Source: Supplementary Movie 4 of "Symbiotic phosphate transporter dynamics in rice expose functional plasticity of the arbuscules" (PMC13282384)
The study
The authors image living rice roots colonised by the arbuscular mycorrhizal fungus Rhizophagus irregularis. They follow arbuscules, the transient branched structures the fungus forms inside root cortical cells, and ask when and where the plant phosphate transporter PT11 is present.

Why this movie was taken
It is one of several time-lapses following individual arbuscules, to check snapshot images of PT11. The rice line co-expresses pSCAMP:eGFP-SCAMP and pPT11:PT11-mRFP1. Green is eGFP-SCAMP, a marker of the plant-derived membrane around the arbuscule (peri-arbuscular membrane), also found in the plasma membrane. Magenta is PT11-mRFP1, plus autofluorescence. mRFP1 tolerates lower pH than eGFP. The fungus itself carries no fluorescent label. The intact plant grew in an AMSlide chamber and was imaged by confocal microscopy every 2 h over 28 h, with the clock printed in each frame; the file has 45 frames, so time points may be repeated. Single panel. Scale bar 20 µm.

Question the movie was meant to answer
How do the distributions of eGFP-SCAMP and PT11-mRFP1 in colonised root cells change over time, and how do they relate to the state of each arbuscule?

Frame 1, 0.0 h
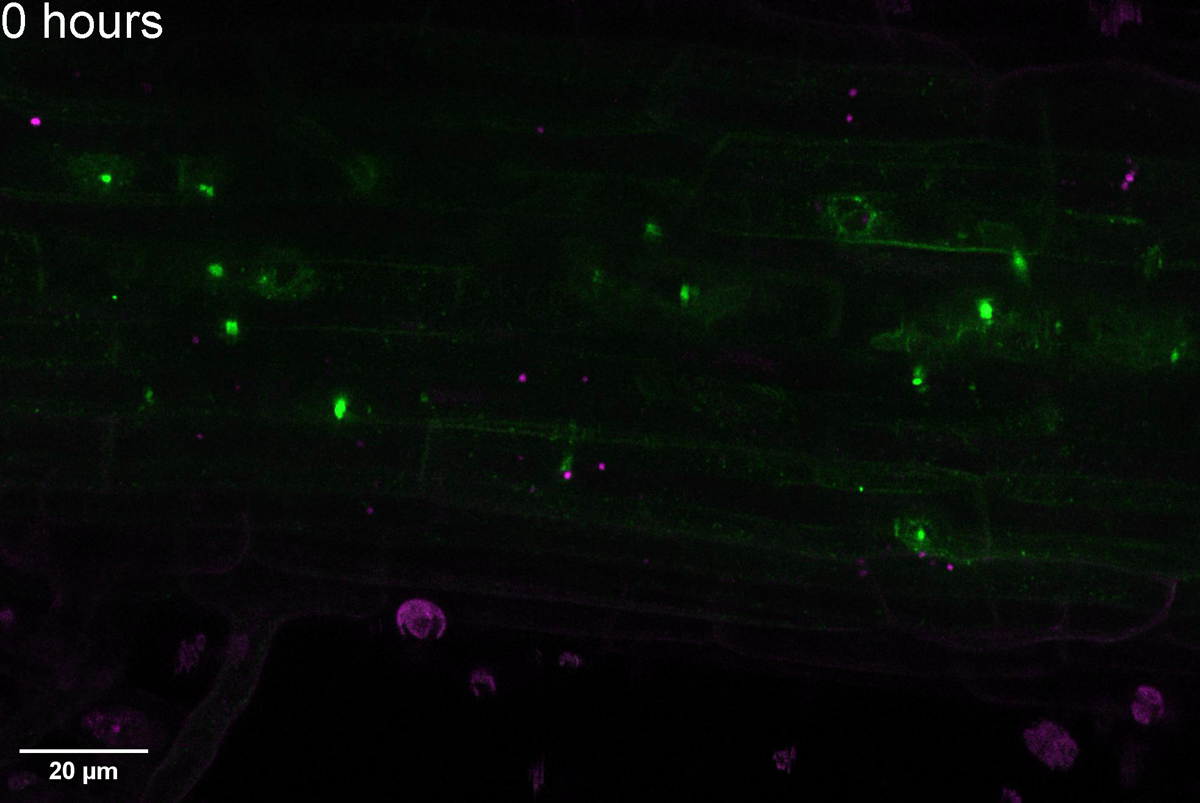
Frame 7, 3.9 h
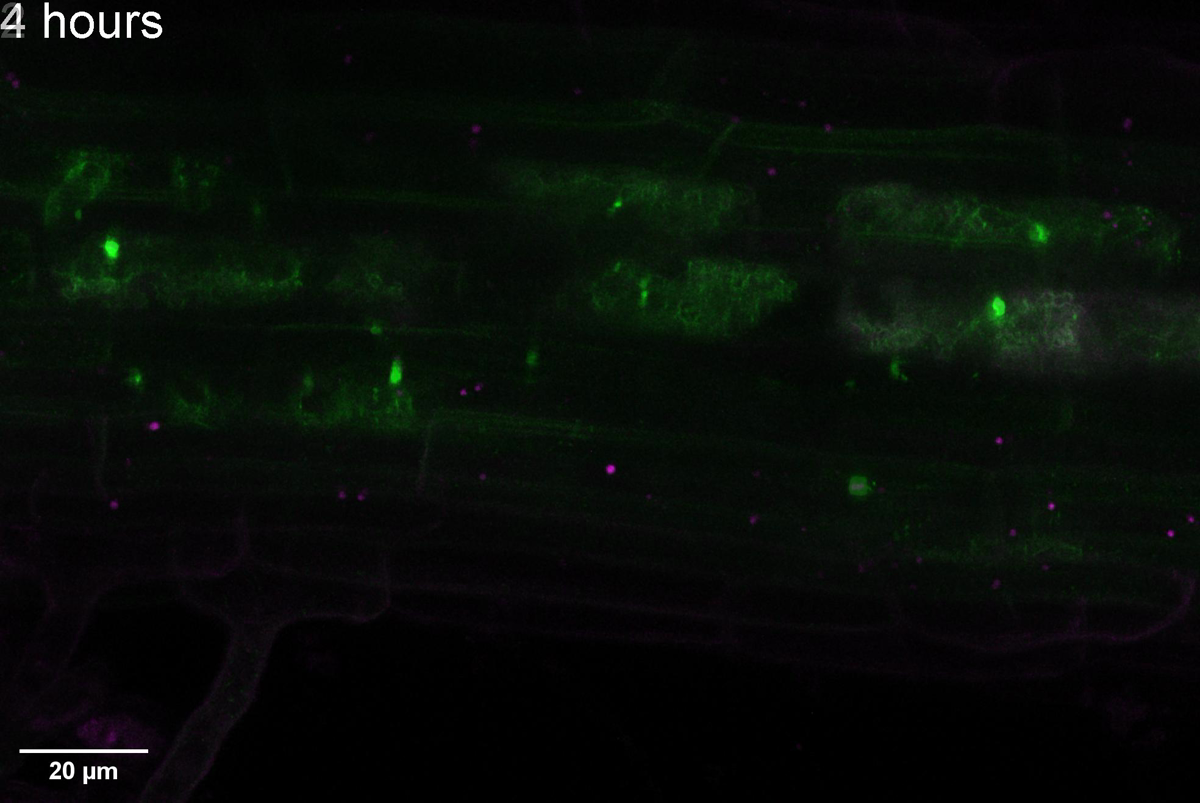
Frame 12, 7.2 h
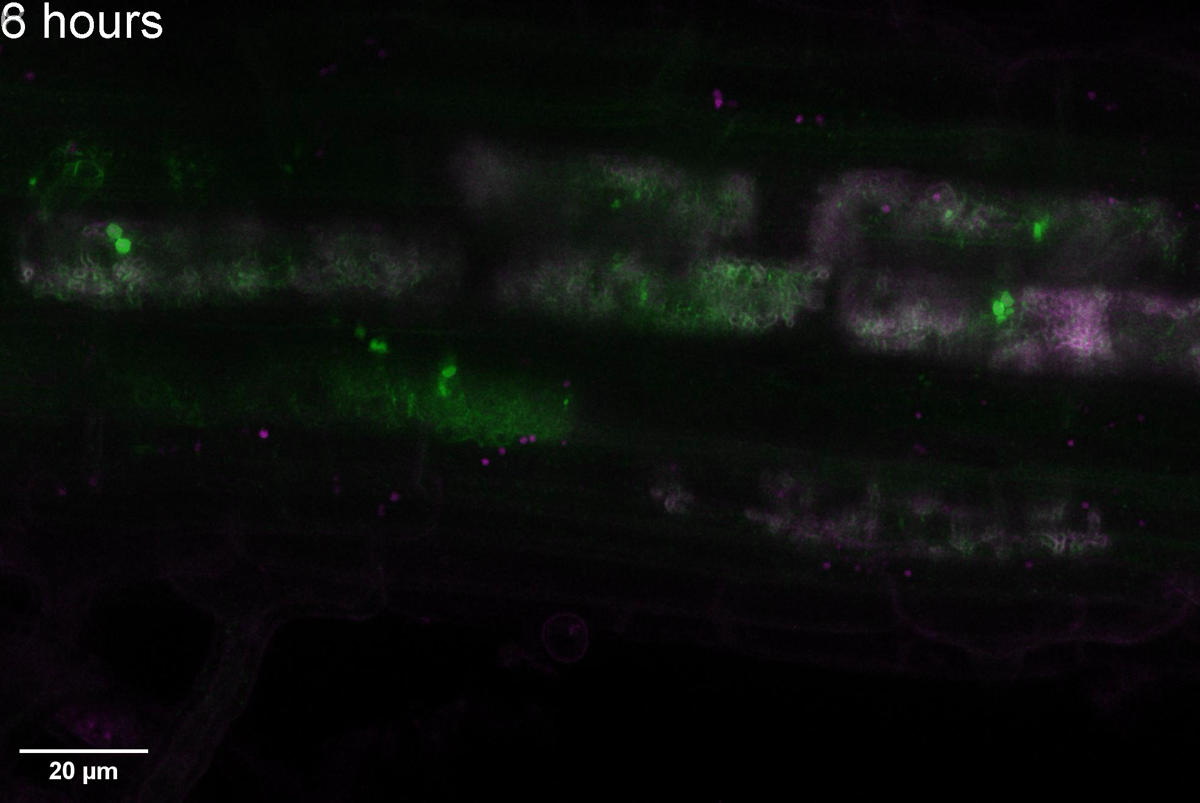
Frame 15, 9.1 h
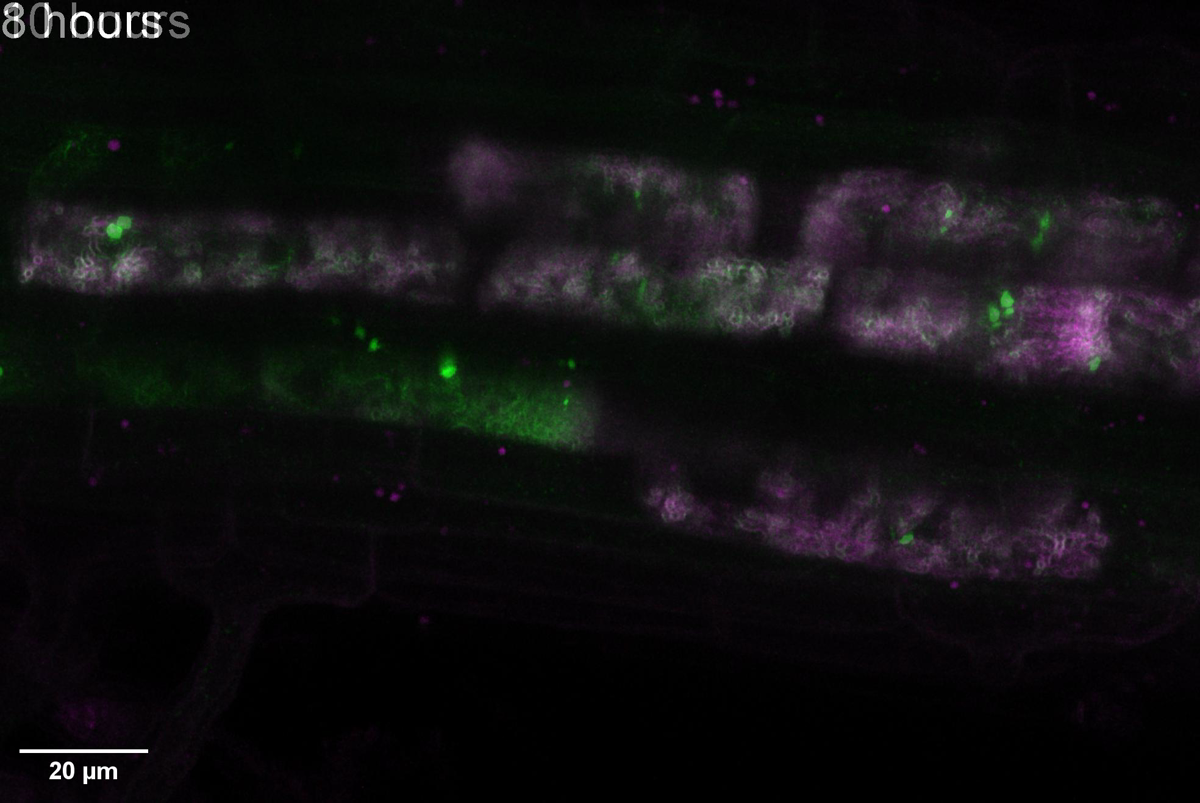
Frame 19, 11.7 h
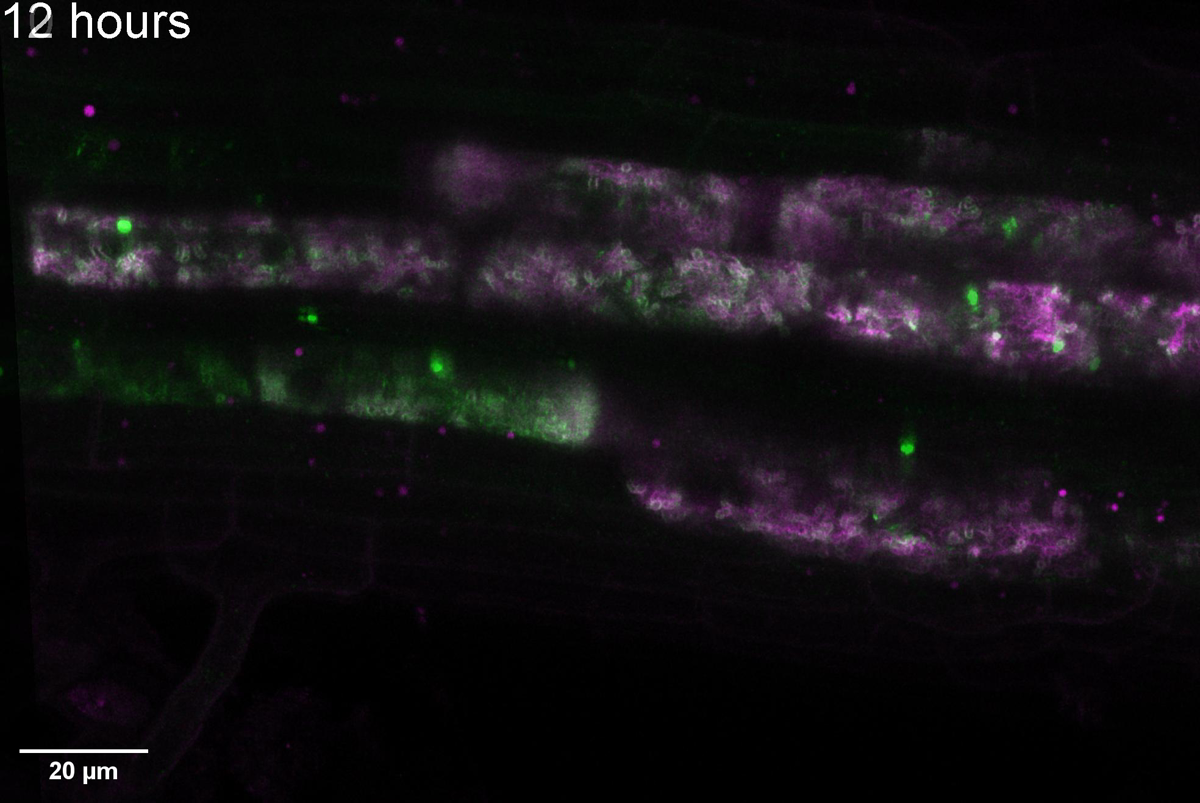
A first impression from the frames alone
Newer arbuscule regions gain PT11 with little or no SCAMP-only phase, while older membrane in the same cell stays PT11-poor. Seen: the middle cell's first SCAMP patch (4-6 h) stays SCAMP-rich at 8-10 h, while the left extension that fills in at about 6 h carries PT11 almost at once. The curved left margin of the upper-right arbuscule appears at 6-8 h already PT11-rich and SCAMP-poor, and the lower-right arbuscule shows both markers in the first scan where it is clear. Inference: the SCAMP-to-PT11 delay may be mainly a cell-wide delay before PT11 is made. Membrane laid down after that switch would carry PT11 from birth, and older membrane would be enriched poorly. Established: work on Medicago PT4 linked its location to expression timing combined with redirected secretion. Alternative: the PT11-poor zone is trunk membrane, or green light is lost more at depth.

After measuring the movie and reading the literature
Transporter onset follows the cell, not membrane age
In rice root cells hosting a fungal arbuscule, the hour at which the phosphate transporter PT11 appears is described at least as well by one shared time per cell as by the age of each patch of membrane, clearly better in 6 of 19 cells, and older branches in the two places measured also fill up with it.

Two tests that would settle this cannot be run here: following the same membrane in raw stacks, and photobleaching PT11 on old branches. What follows is timing in projected images.

An arbuscule enters its host cell as a trunk, then branches. Green SCAMP outlines the plant membrane around it; the phosphate transporter PT11 comes later. The first reader proposed that the delay belongs to the cell, so new membrane carries PT11 from birth and old membrane stays poor.

The film is 15 scans cross-faded into 45 frames, so timing is good to 2 h. In the middle cell, regions where SCAMP appeared at 0, 2, 4 and 6 h waited 6, 4, 2 and 0 h for PT11. Such lags fall partly by construction, so I compared two equal models on held-out strips: one start time per cell, or a start set by the age of each patch. The cell clock was better in 19 of 19 cells from five movies, but clearly (0.05 R2 or more) in only 6; patch age never won clearly, and synthetic patch-age data were recognised in all 19. Two results pull the other way: PT11 onset still rises with local SCAMP onset in all 19 cells, and it was less spread out than SCAMP in only 12. Onset is therefore shared in part, not synchronous.

The claim about old membrane mostly fails. The middle cell's old rings climb from a PT11/SCAMP ratio of 0.05 to 1.33, near the 1.43 of the new extension; one low patch stays poorer. The lower-right cell had a green-only trunk at 0 h, and the upper-right margin first showed SCAMP alone. In Movie 2 a coarse branch gained PT11 with steady SCAMP, and later-appearing areas were PT11-poorer. That is two regions of retrospective loading; overlying branches could contribute.

The best account is a largely cell-wide start of PT11 supply, then delivery to fine branches old and new. The cause is inferred: the source shows no promoter reporter at trunk stage, PT11 confined to fine branches, and wider placement under other promoters. It concludes that timing and localisation are largely transcriptionally controlled, agreeing with Pumplin et al., a paper I could not open. Fig. S9 gives only lifespans for this movie.

What is left as new is modest: a within-cell timing comparison, clear in 6 of 19 cells, and two old regions that fill. Focus shifts, unknown gains and SCAMP onsets cut off at the start of filming remain weaknesses.

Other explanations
1. Trunk or coarse-branch domain makes old zones PT11-poor. For: source Fig. 3C and Fig. S8; Movie 2 trunk edge stays green while clusters turn magenta; the main-movie poor patch is local while old rings fill. Against: STR1/SCAMP-promoter PT11 reaches trunks; the Movie 2 coarse branch gained signal. Likely explains most of the remaining poor patch (0.7); no trunk marker, so untested.

2. Local maturation at a set time after each patch forms. For: positive slopes in 19 of 19; within 0.05 of the clock in 13 of 19. Against: never better by 0.05; clearly worse in 6 of 19. As main cause 0.2.

3. Strict birth-labelling, the first reader's mechanism. For: equal or better than the clock in 4 of 19 (two ties, two wins), and within 0.05 in 10 of 19. Against: clock better in 15 of 19, by 0.05 or more in 9; two old regions gained PT11; Movie 2 is reversed: onset-4 h pixels 1.00, onset-6-8 h 0.74 at 10 h, pixels appearing at 12-18 h 0.18-0.33. About 0.15.

4. Depth, focus, gain or projection. For: stack shift, Movie 5 dimming at 4-8 h, blurred left ends, negative lags. Contributes (0.5); whole effect 0.15.

5. mRFP1 maturation or pH: a constant shift only (inference), so cannot by itself make lag depend on SCAMP onset.

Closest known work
Nearest opened: PMC13282384 (the source). Same: promoter-timed PT11 on fine branches, and wider localisation with earlier promoters. Left as new: the within-cell comparison of PT11 onset with local SCAMP onset, and two regions where old branches gain PT11. Pumplin et al. (its reference 57), not opened and not returned by my searches; known here only through the source's sentence. PMC13655796 (review, opened in passages): MtPT4 and OsPT11 on fine branches of mature arbuscules, undetectable in young or degenerating ones; EXO70I at developing branches is needed to incorporate transport proteins; no within-cell timing in those passages. PMC6934022 and PMC8488203: abstract openings only, not opened.

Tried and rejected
'Newer membrane is PT11-richer' as a general rule: positive in 6 of 7 cells of this movie but mostly weak, negative in one, reversed in Movie 2. 'Nearly synchronous onset': withdrawn, because PT11 spread was narrower than SCAMP spread in only 12 of 19 cells and slopes are all positive. Lag against onset alone is not proof, since it is negative by construction. The first delay model was unfair (shifted SCAMP from another scan, one fewer parameter); replaced by the equal-parameter held-out test. The Movie 2 trunk box was not used as trunk evidence: its ratio rises to 0.63, possibly from overlying branches, which counts against a simple trunk exclusion unless they explain it. Late Movie 2 pixels include faint neighbouring regions. Movie 1 was not opened: no PT11 channel.

